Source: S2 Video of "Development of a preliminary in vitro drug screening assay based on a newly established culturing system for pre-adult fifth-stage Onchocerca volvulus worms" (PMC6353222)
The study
The authors grow the human filarial parasite Onchocerca volvulus in culture from infective third-stage larvae to the fifth stage (OvL5, pre-adult worms), and use these worms in preliminary tests of candidate drugs against adult worms.

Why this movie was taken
It is one of three example movies illustrating the visual motility scale used in the drug assays. Observers scored worms by eye in steps from 0% (no movement) to 100% (constant coiling movement). Live OvL5 worms are filmed on an inverted light microscope (Nikon Eclipse TS100, DS-Fi2 camera); no fluorescent marker is described, so colours are not a reporter. In the assays, worms were kept in transwell inserts (3 µm pore polyester membrane) above a monolayer of human endothelial cells (HUVEC) in 24-well plates; the vessel in this clip is not specified. Single panel. Worm age, drug treatment if any, frame interval and scale are not stated. The field of view differs between the first and last frames; the reason is not stated.

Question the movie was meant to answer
How much, how fast and how continuously do these worms move, and where would they fall on the motility scale?

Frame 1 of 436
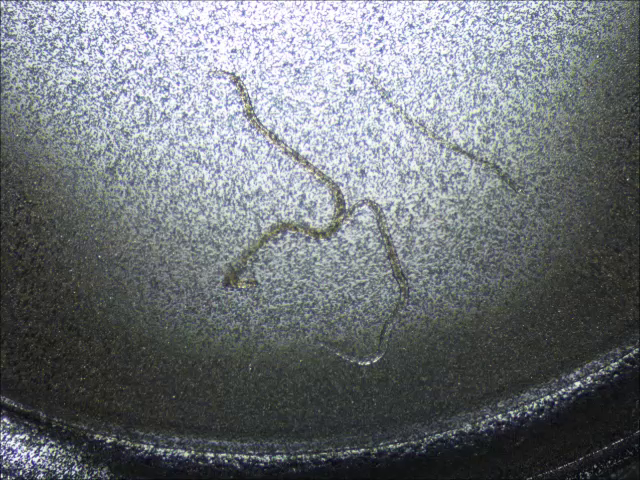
These are pre-adult *Onchocerca volvulus*, each a fluid-filled tube held under pressure by a tough cuticle. Nematodes have only longitudinal body-wall muscle, so they move by bending. In better-studied nematodes, acetylcholine from motor neurons contracts one side while GABA relaxes the opposite side, and waves of alternating contraction make the body undulate or coil. Motility therefore reads out nerve, muscle and energy supply together, which is why a drug assay can score it by eye; a fall in score would not by itself say which had failed or prove death.

Here a thick, darker worm lies in a deep S with one end sharply hooked. A thinner, paler length meets or crosses it mid-body and curves away, most likely a second worm, and a third slender form lies apart, nearly straight and faint. The thickness differences could reflect sex, growth or focus; the faintest form could even be a cast cuticle, and whether it moves will help decide. The speckled floor and curved rim would fit a transwell insert, with its porous membrane obscuring fine anatomy.

The curved bodies are compatible with active muscle tone, but a still worm can also hold a bend, so this single frame gives no motility score.

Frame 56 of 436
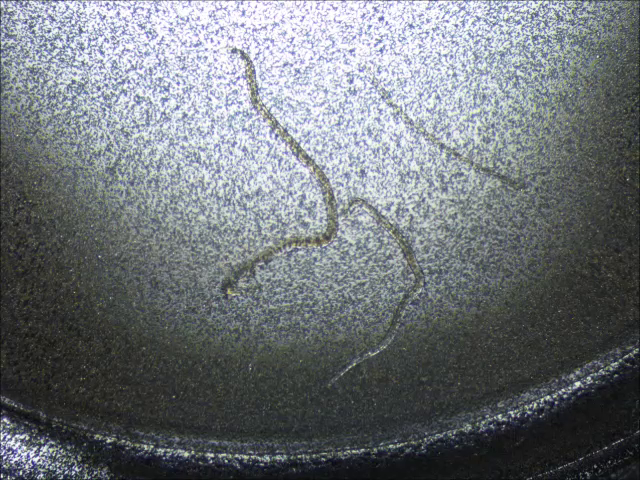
Both larger worms are alive and bending actively, so their nerves and body-wall muscle are still working together. The thinner length is indeed a second worm. Its near end draws clear of the thick worm and shows as a free, hooked tip, while its far end, near the rim, swings from curling back toward the worms to pointing outward. The two ends bend differently at the same time, which fits local muscle contraction better than passive drift.

The thick worm holds its S for most of the interval while its hooked end shifts. Its lower bends then flatten and its opposite end extends, probably as contracted muscle relaxes and the opposing side shortens, with internal pressure helping to restore length.

The faint third form only bows slightly, which could be weak movement or fluid drag, so a cast cuticle is not excluded. So far the two active worms make uneven, partial bends without coiling or much net travel, short of the 100% pattern over this stretch.

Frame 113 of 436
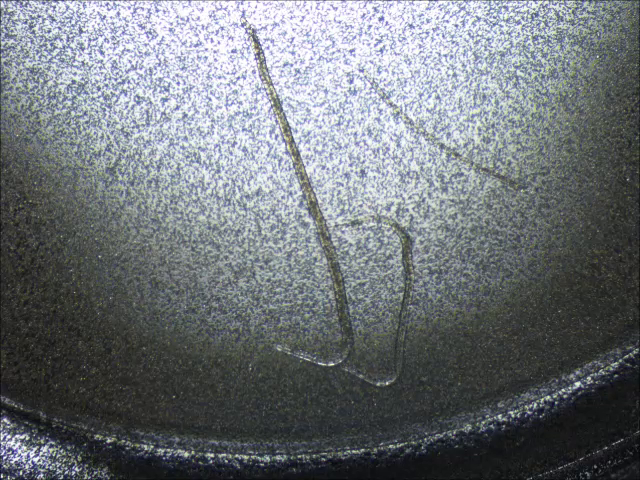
The thick worm is unbending almost its whole length, so the muscle tension holding its S was active and reversible rather than a fixed posture. Its mid-body bend opens steadily and largely in place while the rim-side half swings toward the rim. The folded rim-side end then unrolls into a slender, tapered tip, leaving one sharp bend there. The opposite end straightens last. This staggered sequence suggests that muscle tone changes region by region, though it does not clearly show a single travelling wave.

The thin worm does the reverse: its near end first uncurls, then both ends turn toward the thick worm, giving a bracket shape. The bends now face the same way, probably because muscle along one side dominates. Its tips meet or overlap the thick worm, but contact alone does not show that one worm responds to the other.

The faint form barely changes and remains ambiguous. The two active worms keep bending throughout this stretch, with large posture changes but no tight coiling.

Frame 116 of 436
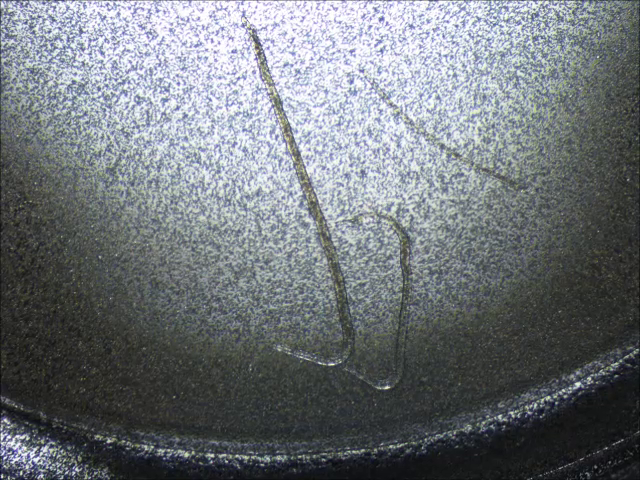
The thin worm makes a small local adjustment while the thick worm pauses. The thin worm's near end arches more strongly, its long middle stretch edges toward the thick worm, and its rim-side bend slides slightly toward the rim. Its overall bracket shape persists, so muscle along the inner side is probably holding tension while small changes in tone reshape the near end. The middle stretch and rim-side bend may simply be carried along, because a pressurised, cuticle-bound body transmits local bending along its length.

The thick worm keeps its straightened body and its single sharp bend almost unchanged, even where the thin worm's tips meet or overlap it. The thin worm's shift therefore does not come from the whole dish moving, and it does not visibly drag its neighbour. The faint form also stays put. Over so few frames, the thick worm's stillness shows only a brief hold, not lost motility.

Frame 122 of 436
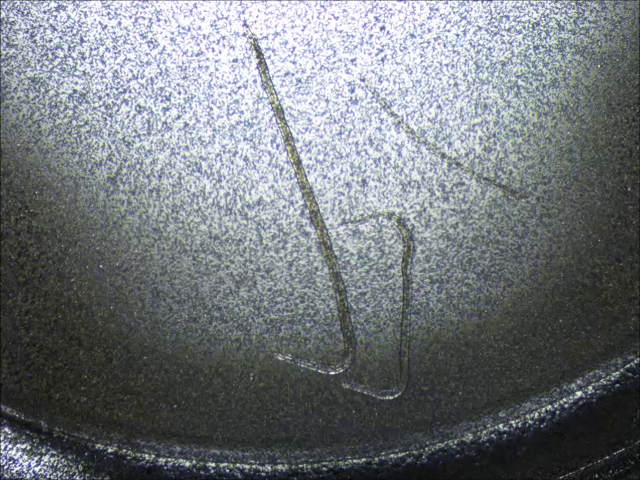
The thin worm is redistributing its bending rather than making a new large stroke. Its near end loses the small kink behind the tip and extends as a smooth, shallow arc, while the turn into the middle stretch tightens into a sharper corner. At the rim-side end, the rounded bend squares off and the tip clears the thick worm's bend, leaving a visible gap. Muscle is probably relaxing near the tips while one-sided tension persists at the two corners, so the bracket is an actively adjusted posture. The tip's withdrawal could be passive recoil as much as a local contraction, and is not evidence of a reaction to its neighbour.

The thick worm keeps its straight body and single bend; it, the faint form and the rim all shift together, so that displacement is movement of the dish or view. The thick worm's pause therefore continues, and the faint form still shows no clear movement of its own.

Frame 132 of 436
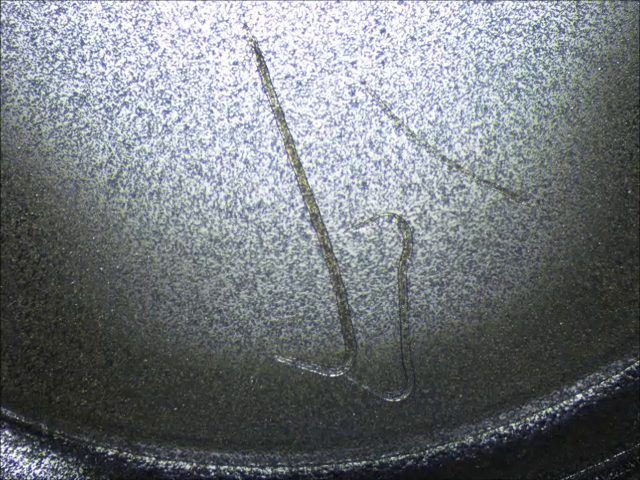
The thin worm is now bending in opposite directions along one body length, the alternating pattern expected when muscle on one side shortens while the other side dominates in the next segment. Its middle stretch stays nearly straight at first. It then dips toward the thick worm just behind the near-end corner, while the part closer to the rim bows outward, turning the straight side of the bracket into a shallow S. The rim-side corner rounds into a hook and its short end segment tilts, bringing the tip back close to the thick worm's bend.

One-sided tension therefore no longer explains the whole posture. The bends grow largely in place, so a travelling wave is not established.

The thick worm's hold continues unchanged. The faint form also keeps its place and shape against the floor even while the thin worm bends nearby, so it shows neither movement of its own nor drift in stirred fluid here.

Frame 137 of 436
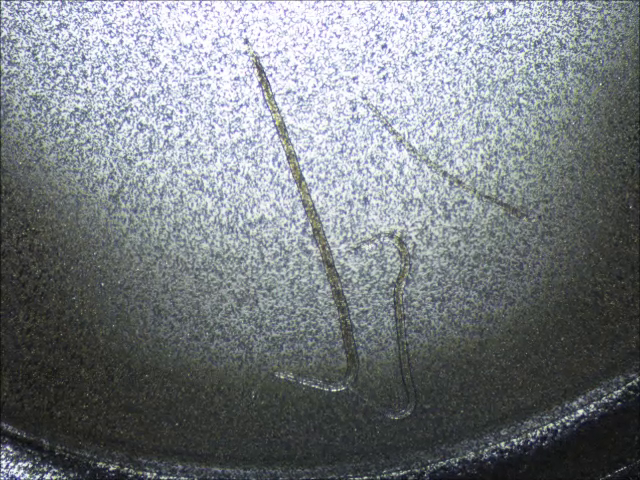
The thin worm is deepening one local bend, strengthening the alternating curvature seen earlier. Just behind its near-end corner, the inward dip moves progressively closer to the thick worm, while the outward bulge beside it becomes more pronounced, so this stretch now forms a clear S. The dip grows largely in place, probably because muscle contracts on opposite sides of these two neighbouring regions. It still gives no convincing travelling wave. The near-end tip also edges toward the thick worm without clearly touching it. Beyond the dip, the long rim-side stretch and its hook keep almost the same shape, so the activity is regional.

The thick worm still holds its straight body and single bend. It, the faint form and the rim all shift together with the view, leaving no clear movement of their own. At this moment the two active worms therefore differ: one makes small, slow adjustments while the other pauses, and neither coils.

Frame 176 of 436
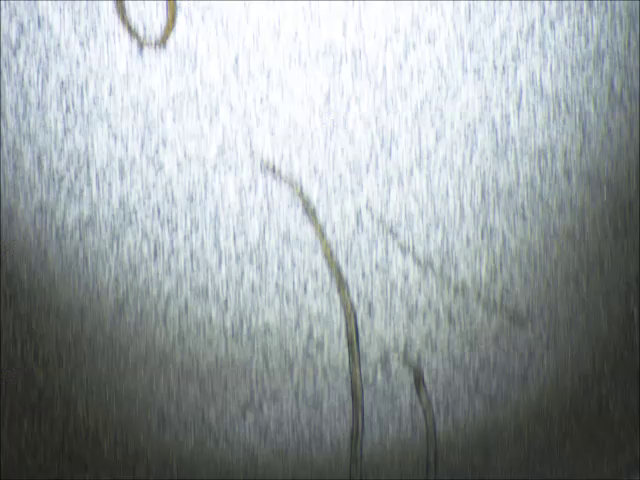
The thick worm ends its pause, so the hold was a reversible rest and not lost motility. Its rim-side end moves first: the short end segment swings steadily toward the rim and opens the sharp bend, probably as tension on the inner side relaxes. Soon afterwards the opposite end, almost straight until now, bows into a smooth arc that deepens and extends along the body. One end unbends as the other bends, which fits separate local control of muscle along the body, although a slow wave of bending cannot be excluded.

The thin worm stays active as well. Its near-end S persists at first and then flattens, while its rim-side half edges away from the thick worm and its end segment swings from pointing away from the rim to pointing toward it. Tension behind the rim-side hook is probably relaxing. The thick worm's own end segment sweeps through the same place at the same time, however, so contact could have pushed the thin tip.

The faint form moves only with the shifting view and shows no clear bending. That shift also brings in another thick body, curved into a tight U at the field edge. It is probably another worm; the motion-blurred view cannot show whether it is moving or coiling.

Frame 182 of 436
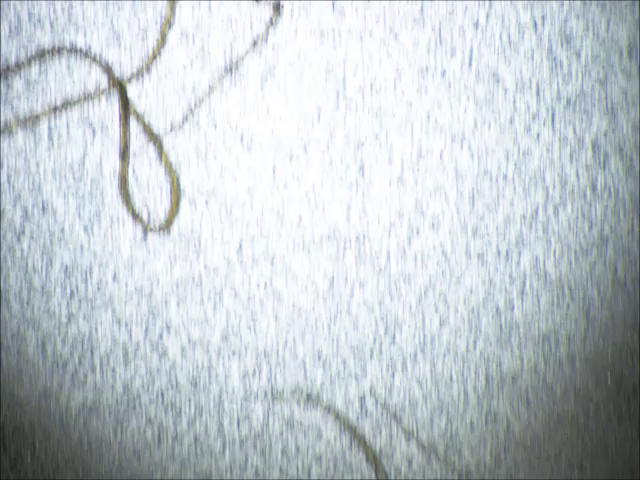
The thick worm is deepening the bend at its free end, so the activity that ended its pause continues. Its end first keeps nearly the same arc, then turns over more sharply, and the adjoining body swings toward the faint form. Measured against that form, the change exceeds the shift of the view. Muscle along the inner side of the arc is probably shortening further, although the rest of the body is now out of view and could be pushing or carrying this end along.

The U-shaped body noted earlier is the base of a long, narrow loop, part of a group of crossing lengths that is probably more than one worm. The loop's visible part keeps its shape throughout, so it is a coiled posture rather than coiling movement, and would not by itself earn a high motility score. Such a brief hold could be muscle tone, rest or entanglement.

The thin worm has left the field, so its activity cannot be judged, and the faint form still shows no clear bending.

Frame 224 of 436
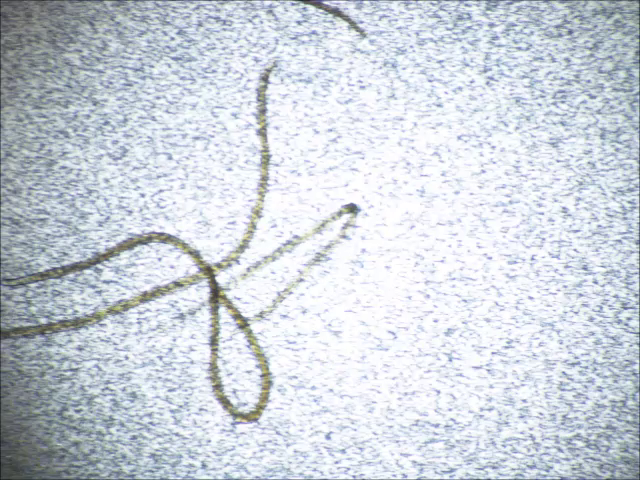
A slender, paler worm lying across the looped group folds itself and then holds the fold, the clearest activity in this part of the dish. It shows as two arms meeting at a sharp, dark turn, most likely a hairpin in one body seen partly end-on. The arm beside this turn first carries a small kink, which smooths out. The straightened arm then swings progressively across the thick length toward its partner, closing a wide V into a narrow one. Measured against the loop, this exceeds the shift of the view. Muscle on the inner side of the hairpin is probably shortening while the kinked stretch relaxes, with internal pressure keeping the arm straight as it swings. The swing is over by about frame 215, and both arms then keep nearly the same spacing to the end of the interval.

The thick loop still holds its shape, and the upright length, whose tapered end has come into view, shows little bending. This longer hold favours rest, sustained tone or entanglement over coiling, but cannot show lost viability. Motility therefore differs between neighbours: slow, partial folding beside near stillness, well short of constant coiling.

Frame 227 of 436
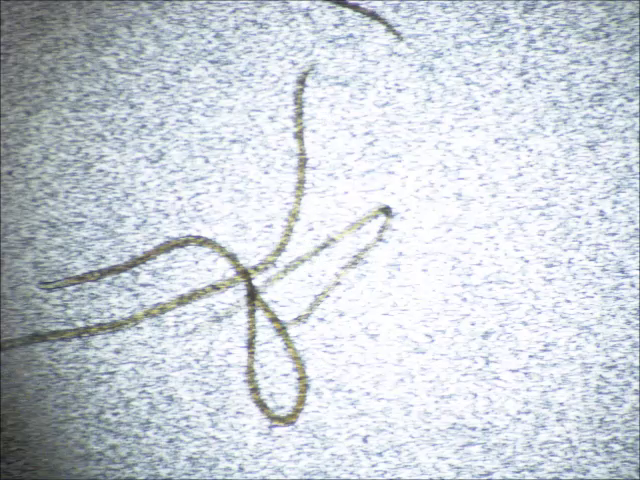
The slender worm is nearly still, but its hairpin begins to open by a very small amount. Its turn and one arm keep their places on the floor, while the other arm, which had been holding close to its partner, lifts slightly away along its length, by less than the worm's own width. Muscle on the inner side of the hairpin is therefore probably starting to let go. This is only one new picture of a moving view, so the change is better read as a possible start than as a stroke.

The thick loop and the upright length shift together with the view and show no bending of their own. The shift brings the arched length's far end clear of the field edge, and it too keeps its place. This may be the looped worm's end, but the loop's returning strand cannot be traced past the crossing, so the number of worms remains uncertain. So short a step adds nothing to the thick worms' score; the slender worm's preceding fold still demonstrates motility, but it was intermittent rather than constant.

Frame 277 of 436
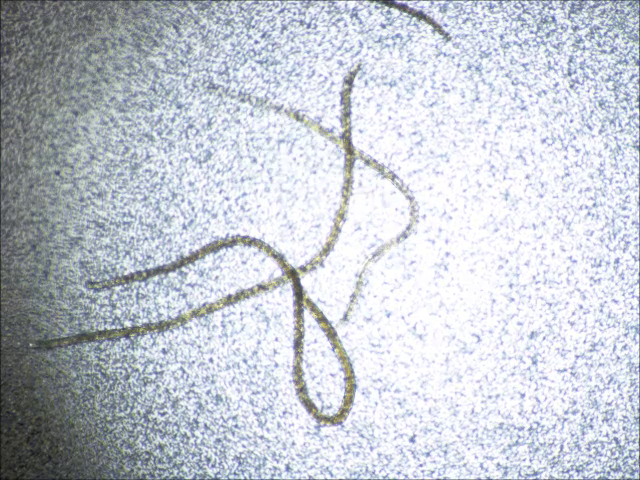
The slender worm ends its pause by unfolding, so the hairpin was a reversible, actively controlled bend and not a trapped fold. The sharp turn first rounds out. The longer arm then swings steadily away from the loop and across the upright thick length, leaving a broad, hooked bow. Muscle on the inner side of the turn is probably relaxing while the outer side shortens, with internal pressure helping to straighten the arm. The other arm develops a reverse curve beside the turn, but its tip stays near the loop, so opposite sides probably dominate in neighbouring regions. Again, no travelling wave is clear.

The moving arm leaves the crossing without visibly pulling the thick lengths, which weakens entanglement as an explanation for the slender worm's earlier pause. The thick group keeps its posture, with a tapered end now visible. The upright length appears continuous with that end, favouring two thick worms. Their stillness lengthens but cannot separate rest from impairment, while their neighbour makes large, slow strokes without constant coiling.

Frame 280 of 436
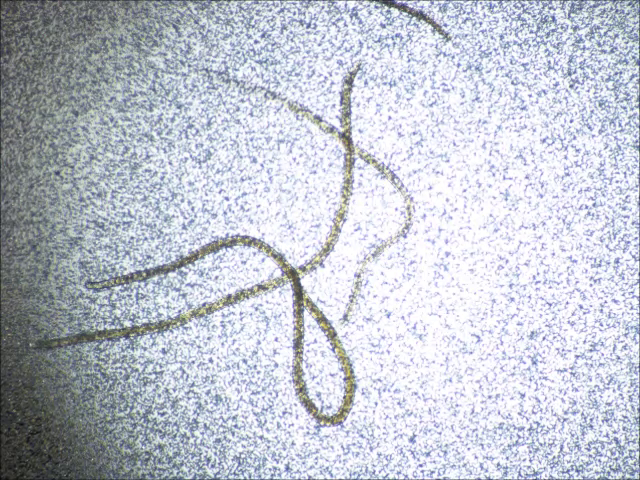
The slender worm is still unfolding, in a small continuation of the same slow stroke. Its longer arm swings a little farther from the loop, so its crossing point slides toward the tapered end of the upright thick worm. Meanwhile the outermost part of its bow draws slightly inward and the turn into the shorter arm looks more angular. The shorter arm keeps its reverse curve, and its tip near the loop hardly moves. The bow is therefore opening on one side of a comparatively steady end, probably as inner-side muscle lets go along the longer arm while tension persists near the turn. Pressure-driven recoil of the body could contribute.

Both thick worms keep their positions and postures, so the slender worm's shift is its own movement and not the dish or view. The crossing slides without visibly deflecting the upright worm, which again fits free overlap over entanglement. Three frames add little to the thick worms' score beyond a longer hold.

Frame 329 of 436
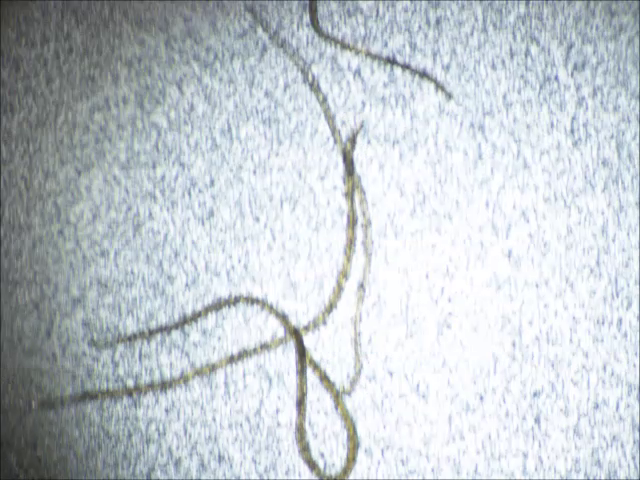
The slender worm completes its slow unfolding, converting its hooked bow into a long, nearly straight course beside the upright thick worm. Its longer arm swings round steadily while the bulge flattens, then both nearly stop. Muscle on the inner side of the old turn is probably releasing while opposing tension and internal pressure straighten the body. The shorter arm's end moves toward the loop and its tip becomes a dark spot, probably turning out of the focal plane and seen end-on. The tip finally shows as a small hook against the loop, so fine bending continues locally after the large stroke ends, although view movement blurs that last position.

The looped and upright worms hold their shapes even with the slender worm lying along one of them, so contact provokes no visible response. The view shift also reveals a sharp bend in another thick body whose visible end stays still. Activity remains slow, intermittent and uneven between worms, without coiling.

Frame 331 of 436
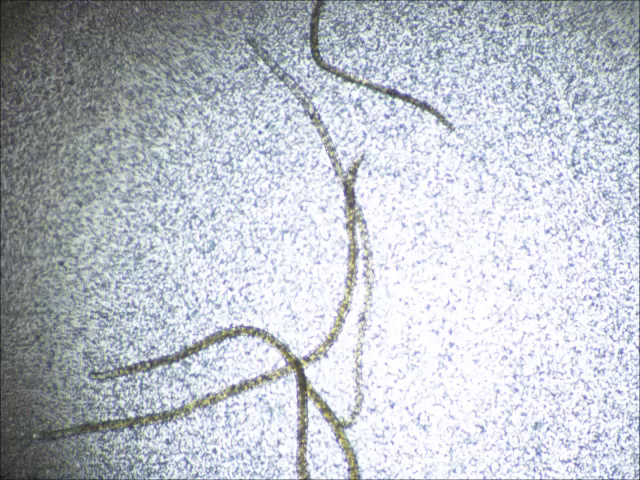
No worm changes posture here: the slender worm keeps its newly straightened course, and none of its neighbours starts a stroke. Every body, including the separate thick worm with the sharp bend, shifts by nearly the same amount, so the displacement belongs to the dish or view.

With the motion blur gone, the slender worm's small hook against the loop is still there, which supports a real local bend at that end. Muscle on its inner side is probably keeping some tension while the rest of the body stays extended, although the tip could also simply be resting against the thick worm. The slender worm's opposite tip is now clear of the field edge, showing one long, shallow curve that crosses the upright worm near its tapered end.

This stretch holds only one new picture, too short to count as a pause or to change any worm's score. What it adds is that the slender worm's large unfolding stroke has ended without starting another.

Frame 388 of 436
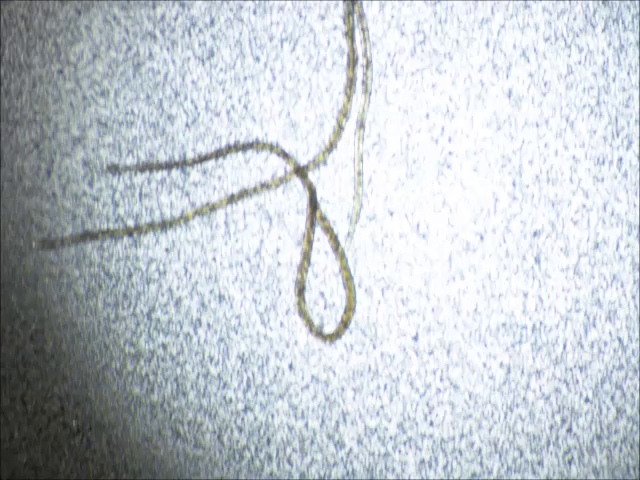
The thick looped worm breaks its long hold with a small, slow bend, so its earlier stillness was at least partly rest. Measured against the upright worm it crosses, the arched arm flattens and its tip swings away from the upright worm's far arm, while the loop strands tilt and overlap farther below the crossing. Muscle along the arch is probably relaxing as the opposite side shortens. The change is over by about frame 349 and the new posture then holds.

During the same stretch both ends of the slender worm straighten together: the hook against the loop lets go, so it was reversible too, and the far tip extends outward. The arch was already flattening while that hook still touched the loop, so release of the hook did not start the looped worm's movement. Contact could still have passed some force either way, because the hooked end and the loop strand shift while touching.

The loop is now seen to close in a single smooth turn, but its returning strand still disappears at the crossing. The separate bent worm, seen from tip to tip, keeps its place and shape while in view. Activity remains weak and intermittent in this group.

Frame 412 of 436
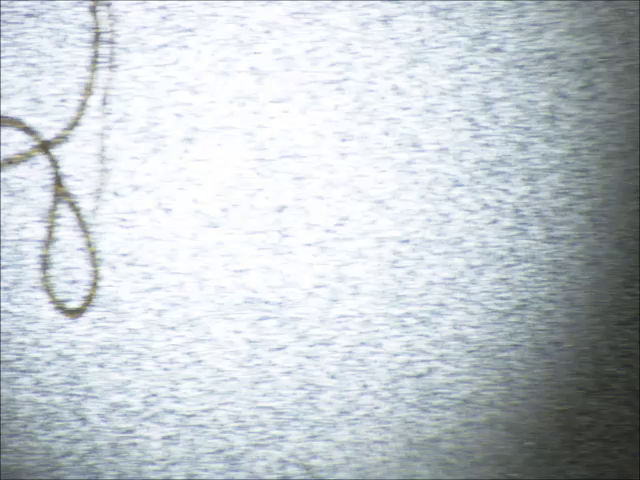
All three worms in this group are resting: the looped worm, the upright worm it crosses and the slender worm beside them keep their postures while the view slides away. The loop, its crossing, the arched arm and the slender worm's end beside the loop all shift together, and the free tips of the thick worms show no bending of their own before they leave the field. The looped worm's earlier small bend was therefore followed by a real hold. Low, steady muscle tone against internal pressure could maintain these curves, but a relaxed worm resting on the floor could look the same.

The slender worm made large strokes earlier, so its present stillness is best read as a pause. For the thick pair, especially the upright worm, which has shown no clear stroke, the clip still cannot separate rest from weakness. Short bouts between long holds again place this group far from constant coiling. The newly exposed floor contains no further worms.

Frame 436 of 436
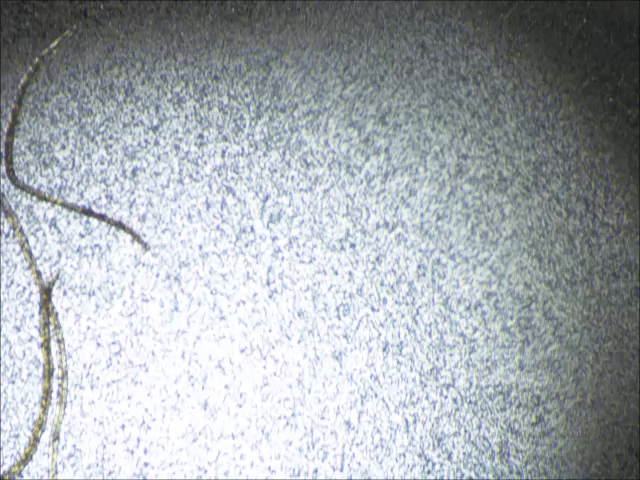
The group of worms stays at rest to the end of the clip. While the view is nearly steady, the loop, its crossing and the slender worm's end beside it keep the same spacing and shape, so the hold seen before continues. Steady muscle tone or passive rest would look alike here.

When the view then moves toward the upright worm's tapered end, the slender worm still crosses it there in the same long, shallow curve, and no new stroke shows. The separate bent worm comes back with both tips visible. Its bend and tips lie almost exactly where they did relative to the upright worm's tip when it was last in view, so it has made no lasting change of posture, although a small bend and return while it was out of sight cannot be excluded.

Across the clip, the worms that move bend slowly, region by region, with long pauses, and none coils continuously. That places the sample between the extremes of the scale, with clear differences between worms; a precise percentage, or the viability of the stillest worms, cannot be read from this clip.

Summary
These pre-adult *Onchocerca volvulus* worms bend by contracting longitudinal body-wall muscle against internal fluid pressure, so motility reflects nerve, muscle and energy supply together. Frame interval is not stated, and the picture renews only about every third frame, so times are frame numbers. From frames 1 to 113, the first thick worm unbends from a deep S to a nearly straight body with one sharp bend. The thin worm beside it turns both ends inward into a bracket. The thick worm then pauses until about frame 137, while the thin worm develops alternating bends; afterwards the thick worm bends again (137–182) and the thin worm's rim-side end swings over (137–176).

The view then moves to other worms. A slender worm folds into a hairpin by about frame 215, holds it to about 224, and unfolds into a nearly straight course by frame 329. The thick looped worm makes only a small bend between frames 331 and 349, while both ends of the slender worm straighten; the visible group then rests to frame 436. Muscle probably tightens and releases region by region, although neural control was not observed.

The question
The movie answers this partly. Movement is intermittent and uneven between worms: large posture changes develop gradually (frames 1–113, 137–182, 182–215 and 227–329), separated by pauses (113–137 for the thick worm, 215–224 for the slender worm, 349–436 for the group). No worm coils constantly; the loop at frame 224 is mostly a held posture. The active worms therefore fall between 0% and 100%.

The paper's two other clips support this. In the 100% clip several worms curl and uncurl without clear rests; in the 0% clip most worms are motionless, yet one looped worm slowly opens its loop, so that label does not mean every worm is still. In fixed views, the area changed over 30 frames in this clip's first group is roughly two thirds of that in the 100% clip and three times that in the 0% clip, uncorrected for worm number or contrast.

The upright worm and the separate bent worm show no clear stroke, and the faint form only bows slightly before about frame 59, but the moving view kept each in sight only part of the time. True speed and an exact percentage need the frame interval and scale. If the rim is a standard 24-well insert (about 6.5 mm across), the first thick worm is about 2 mm long, within the 1.5–3.4 mm reported for L5 in another culture system (PMC7899360); this is an inference from the rim's curvature.

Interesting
1. Worms alternate strokes with reversible holds. This could be a rest state, energy saving or culture stress. In *C. elegans*, one neuron can stop locomotion while muscle tone holds the body's posture (PMC6736843), so a frozen bend need not mean failure. The pauses are clear; their cause here is unknown. Longer fixed-view recordings, a touch or warming stimulus, and a metabolic viability assay would separate rest from impairment.

2. The two ends of a worm often bend independently (frames 1–56, 137–176), without a clear travelling wave. Local motor control is plausible, with moderate confidence, but slow waves, passive recoil or pushes between touching worms remain possible. Curvature maps from whole-worm tracking of isolated worms, before and after drugs acting on acetylcholine or GABA receptors, would test this.

3. In the second group, the slender worm makes much larger strokes than its thick neighbours. Sex, age or health could explain it; cultured males are shorter than females (PMC7899360). Confidence is low, because the first thick worm also moved strongly and few worms were seen. Scoring many worms blind, then measuring and sexing them, would test it.

